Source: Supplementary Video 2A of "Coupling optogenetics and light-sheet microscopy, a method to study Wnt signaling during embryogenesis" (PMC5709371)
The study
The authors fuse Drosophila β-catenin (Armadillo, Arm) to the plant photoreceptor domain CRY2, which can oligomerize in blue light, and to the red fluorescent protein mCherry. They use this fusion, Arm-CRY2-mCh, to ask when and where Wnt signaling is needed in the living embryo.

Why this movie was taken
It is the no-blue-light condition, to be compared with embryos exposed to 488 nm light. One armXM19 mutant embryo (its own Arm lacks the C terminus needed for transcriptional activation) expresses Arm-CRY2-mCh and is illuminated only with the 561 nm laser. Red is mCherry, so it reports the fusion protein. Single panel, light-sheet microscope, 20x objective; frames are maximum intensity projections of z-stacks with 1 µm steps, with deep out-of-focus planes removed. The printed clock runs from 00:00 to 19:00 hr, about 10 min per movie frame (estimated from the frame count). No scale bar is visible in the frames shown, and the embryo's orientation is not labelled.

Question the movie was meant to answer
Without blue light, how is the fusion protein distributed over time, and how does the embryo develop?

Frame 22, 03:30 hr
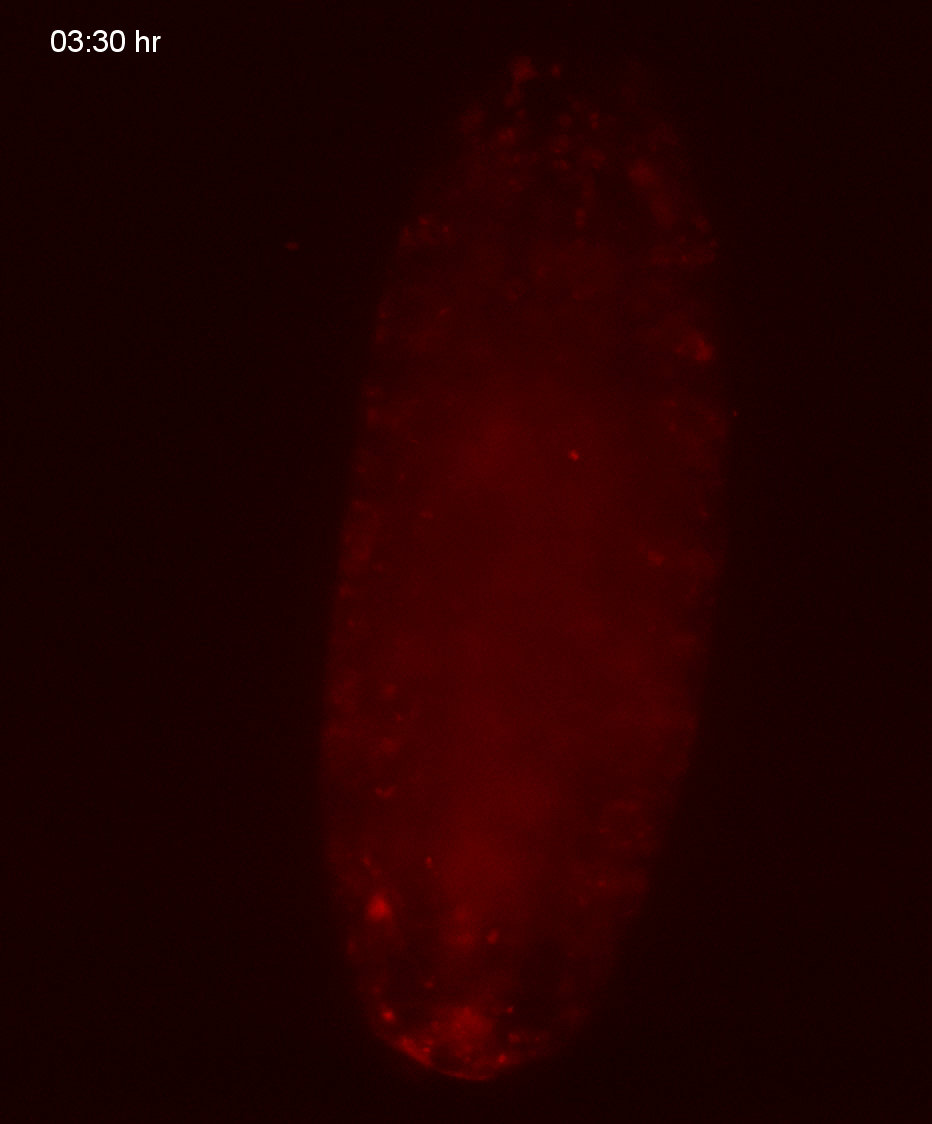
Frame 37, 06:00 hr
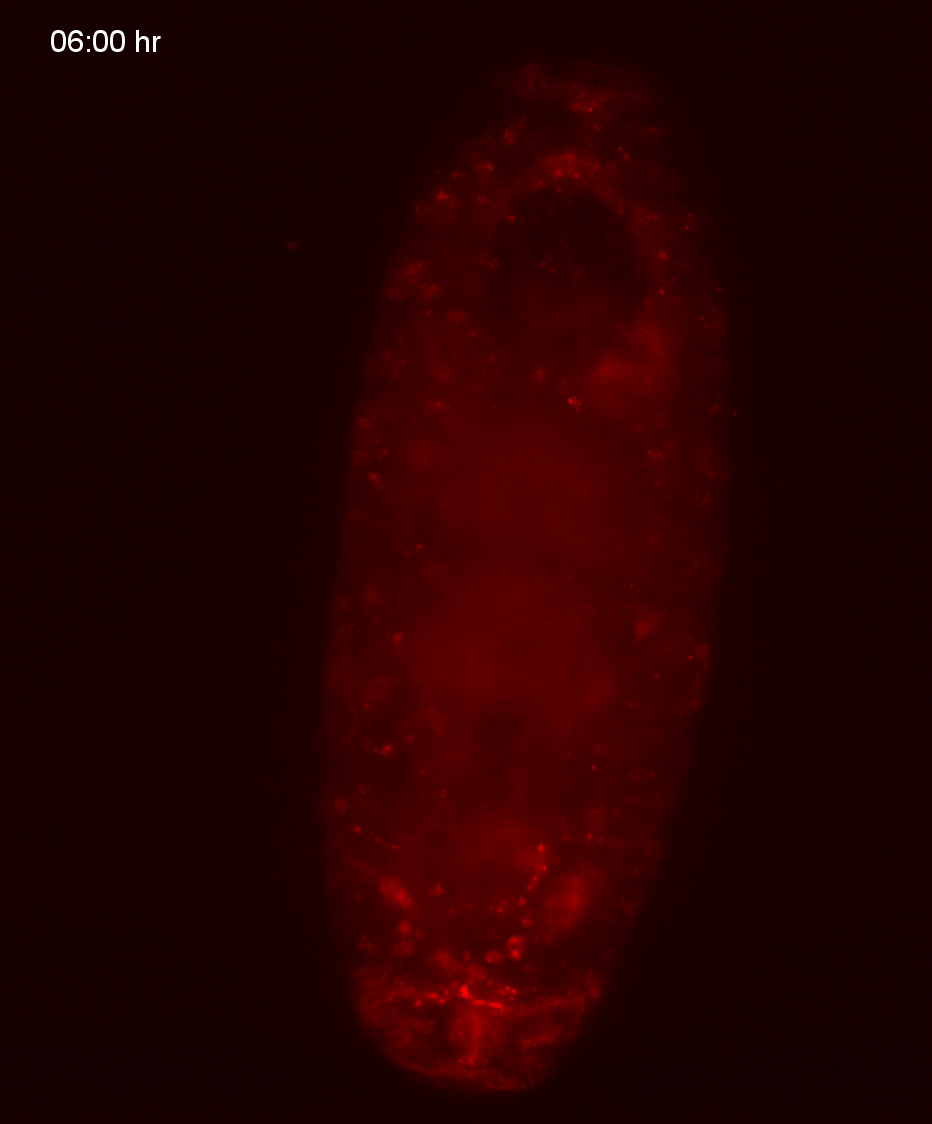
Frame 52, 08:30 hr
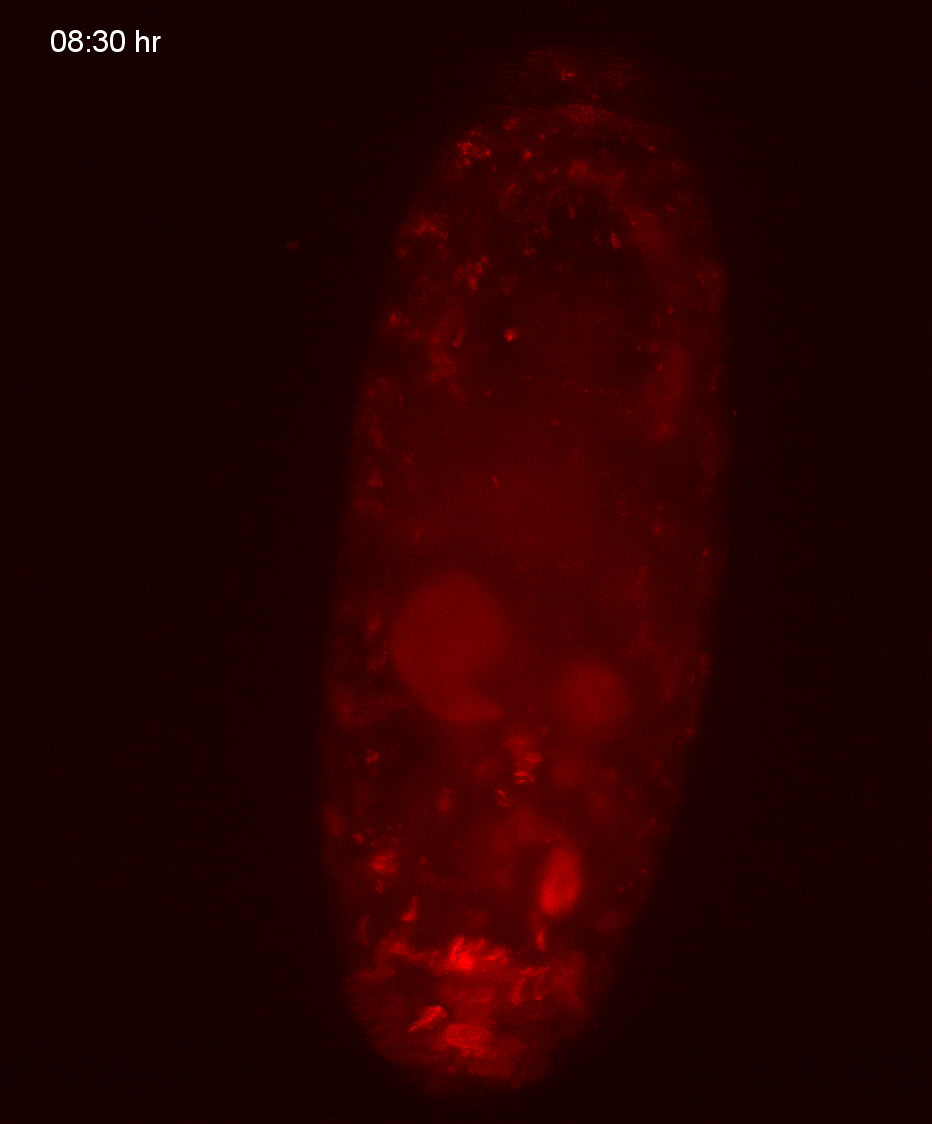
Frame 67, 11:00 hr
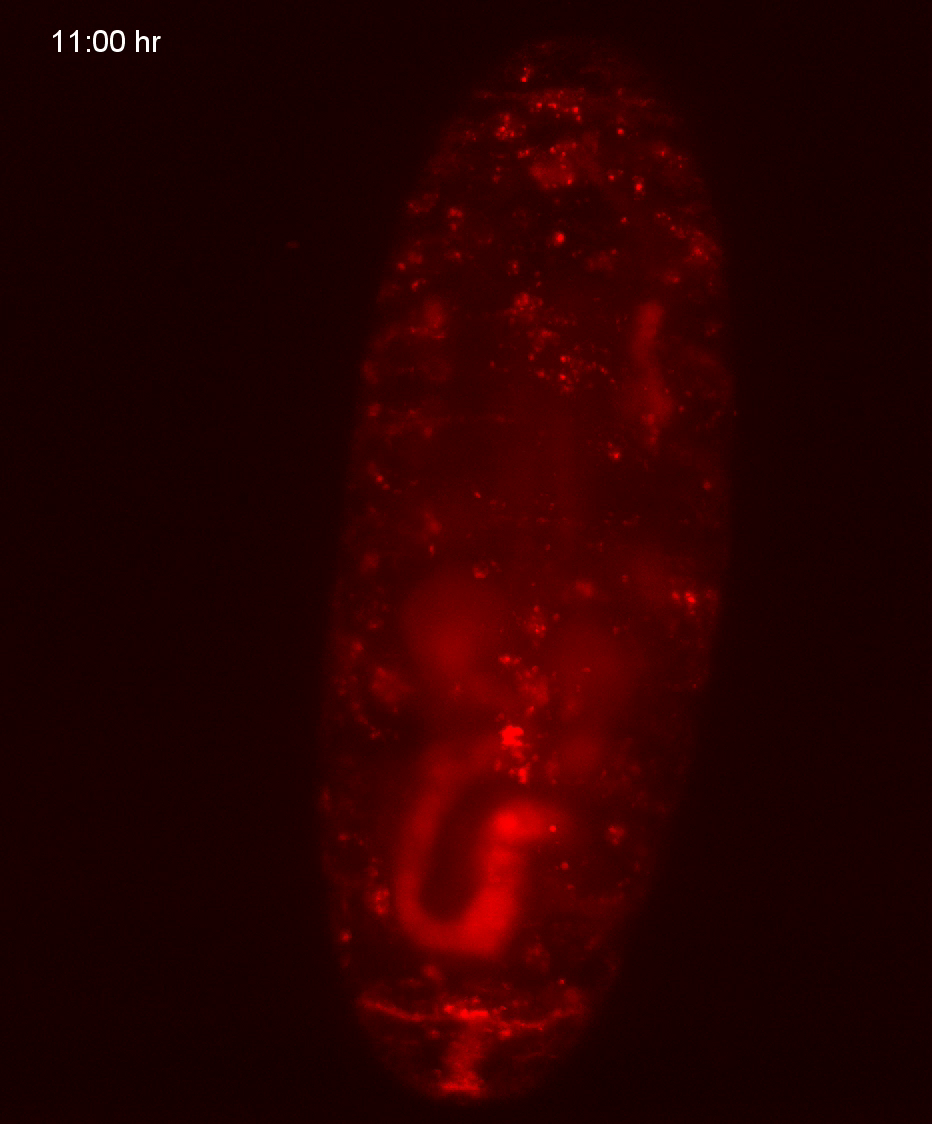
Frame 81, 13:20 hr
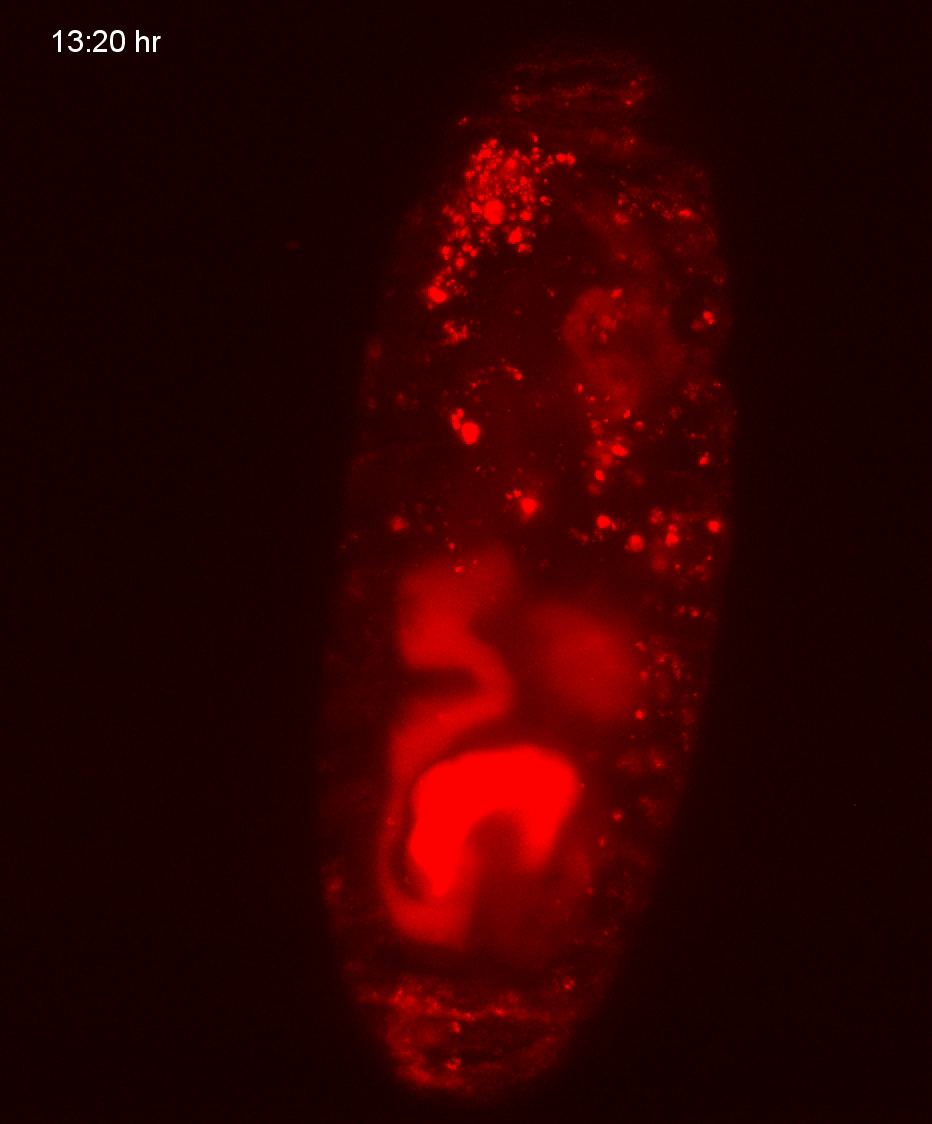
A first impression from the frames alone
A midline group of puncta moves headward for about four hours, possibly marking the tip of the condensing nerve cord. Seen: a beaded chain next to the furrow at 05:50-06:00 gathers into a cluster by 06:30-07:00. A similar cluster then lies progressively nearer the head along the midline at 07:30, 08:00, 08:30, 09:10, 09:40 and 10:10. I estimate from the sheets that the total shift is about a fifth of body length, while the furrow stays put. The notes mention the chain but not this displacement. Known: the fly ventral nerve cord shortens in late embryogenesis, drawing its posterior tip headward, and macrophages line it. Inference: the puncta may be macrophages or debris attached to the nerve-cord tip, so the movie may record nerve-cord condensation through an incidental marker. Individually migrating macrophages or passive dragging by gut coiling are alternatives.

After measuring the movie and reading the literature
Bright specks move headward, perhaps with nerve cord
In one living fly embryo, a small group of bright specks glides forward along the body midline by about a fifth of the embryo's length in about four hours, possibly because it sits at the tail end of the nerve cord as the cord shortens, which was not tested directly.

No nerve-cord or macrophage label exists in this movie, so the cause of the motion is untested, and the two substitute tests did not favour the nerve cord over the gut. What follows concerns 1 cluster in 1 embryo.

The motion itself is real. In the embryo kept out of blue light, a beaded chain beside the hindgut gathers at about 06:00 into a midline cluster that then travels headward. An unfitted midline kymograph shows a continuous slanted front. A fitted path moves from 21% to 43% of embryo length from the posterior end between frames 36 and 62, about 22% in 4 h 20 min; the leading edge read by eye gives about 20%. This matches the first reader's 'about a fifth'. The furrow stays put in quiet frames, the hindgut-like organ stays near y 890-920, and flank strips show no such front, so drift does not explain it. The fitted path runs at 7.4, then 15.4, then 6.1 px per frame, although the first value is inflated by tracking of trailing puncta. The fast stretch roughly coincides with the start of twitching.

The likeliest cause is that the puncta sit on the posterior tip of the condensing ventral nerve cord (about 65%). Direction and duration fit published imaging of the cord's tail (PMC10390342), and faint paired stripes, possibly nerve tracts, run ahead of the cluster and by eye seem to end near it. Against this, the stripes end at the cluster no more sharply than at shuffled positions (p=0.40), and the cluster shifts sideways with the hindgut (r=0.92) as strongly as with the stripes (r=0.87). The published order is fast then slow; here it is slow, fast, slow. Gut dragging is weakened because the hindgut and left midgut lobe stay in place as the cluster passes. Macrophages moving on their own remain possible (PMC7428013).

Of 4 other movies opened, 0 can test it: puncta fill 2B and 3A, 3B is lateral, and in 2C the visible cord hardly shortens.

The source paper notes fluorescence building up in hemocytes, which makes macrophages plausible carriers. I found no description of the motion in the text searched, Figs 2 and 3, or the supplement. Nerve cord condensation is established. What is left is one cluster that may mark it by accident: measurable, but of modest interest.

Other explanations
1) Macrophages migrating headward on their own along the midline, about 17%. For: macrophages wander on the ventral midline at stage 15 (PMC7428013). Against: one group advances with no reversal visible in the kymograph front for four hours. No test here separates this from carriage.
2) Passive dragging by the gut or attachment to it, about 14%. For: the gut deforms at this time and shifts sideways with the cluster as strongly as the stripes do. Against: the hindgut-like organ stays near y 890-920, and the left midgut lobe stays in about the same place, while the cluster travels about 210-230 px.
3) Different puncta lighting up at successive places, about 3%. For: single puncta rearrange and some appear behind the front. Against: unbroken front in the unfitted kymograph.
4) Drift, rescaling or splicing, under 1%. Against: stable outline, stationary furrow and flank puncta in the same frames.

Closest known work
Nearest: PMC10390342 (opened, passages): live imaging of nerve cord condensation with tracking of its tail; a rapid tail-to-head phase of about 3 h from stage 15, then a slower one of about 9 h; hemocytes deposit Collagen IV on the cord, and deleting them reduces shortening. Same: hours-long headward motion on the midline, with hemocytes involved. Differs: labelled cord and Collagen IV; fast-then-slow order. For stage 17 it used Mhc mutants that do not twitch yet condense normally, which speaks against twitching driving the fast phase here.
PMC9905486 (opened, passages): condensation is bidirectional and oscillatory, citing earlier work; no puncta marker.
PMC7428013 (opened, passages): macrophages between epidermis and cord on the ventral midline, wandering at stage 15; no group carried by the tip.
PMC5709371 (source, opened): hemocyte fluorescence noted, motion not.
Olofsson and Page 2005 and Karkali et al. 2022 were seen only as cited titles, not opened.
Left as new: only that one cluster of fusion-protein puncta shows such a motion, in one embryo.

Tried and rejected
Against the nerve-cord reading: the stripe-ending test looked positive but failed the shuffled-position control (p=0.40), and with larger gaps between the compared blocks the contrast ahead of versus behind the cluster weakens further. Sideways co-movement does not separate cord from gut (hindgut r=0.92, stripes r=0.87, midgut r=0.74). The cord in 2C hardly shortens. The slow-fast-slow order differs from the published one.
Against tracking: the greedy tracker lost the cluster after frame 55; the fitted path is anchored, step-capped and sits on trailing puncta at frames 38-41. Script failures: a missing module, no printed results; the numbers come from the rerun in a check.
Rejected: drift or display change.

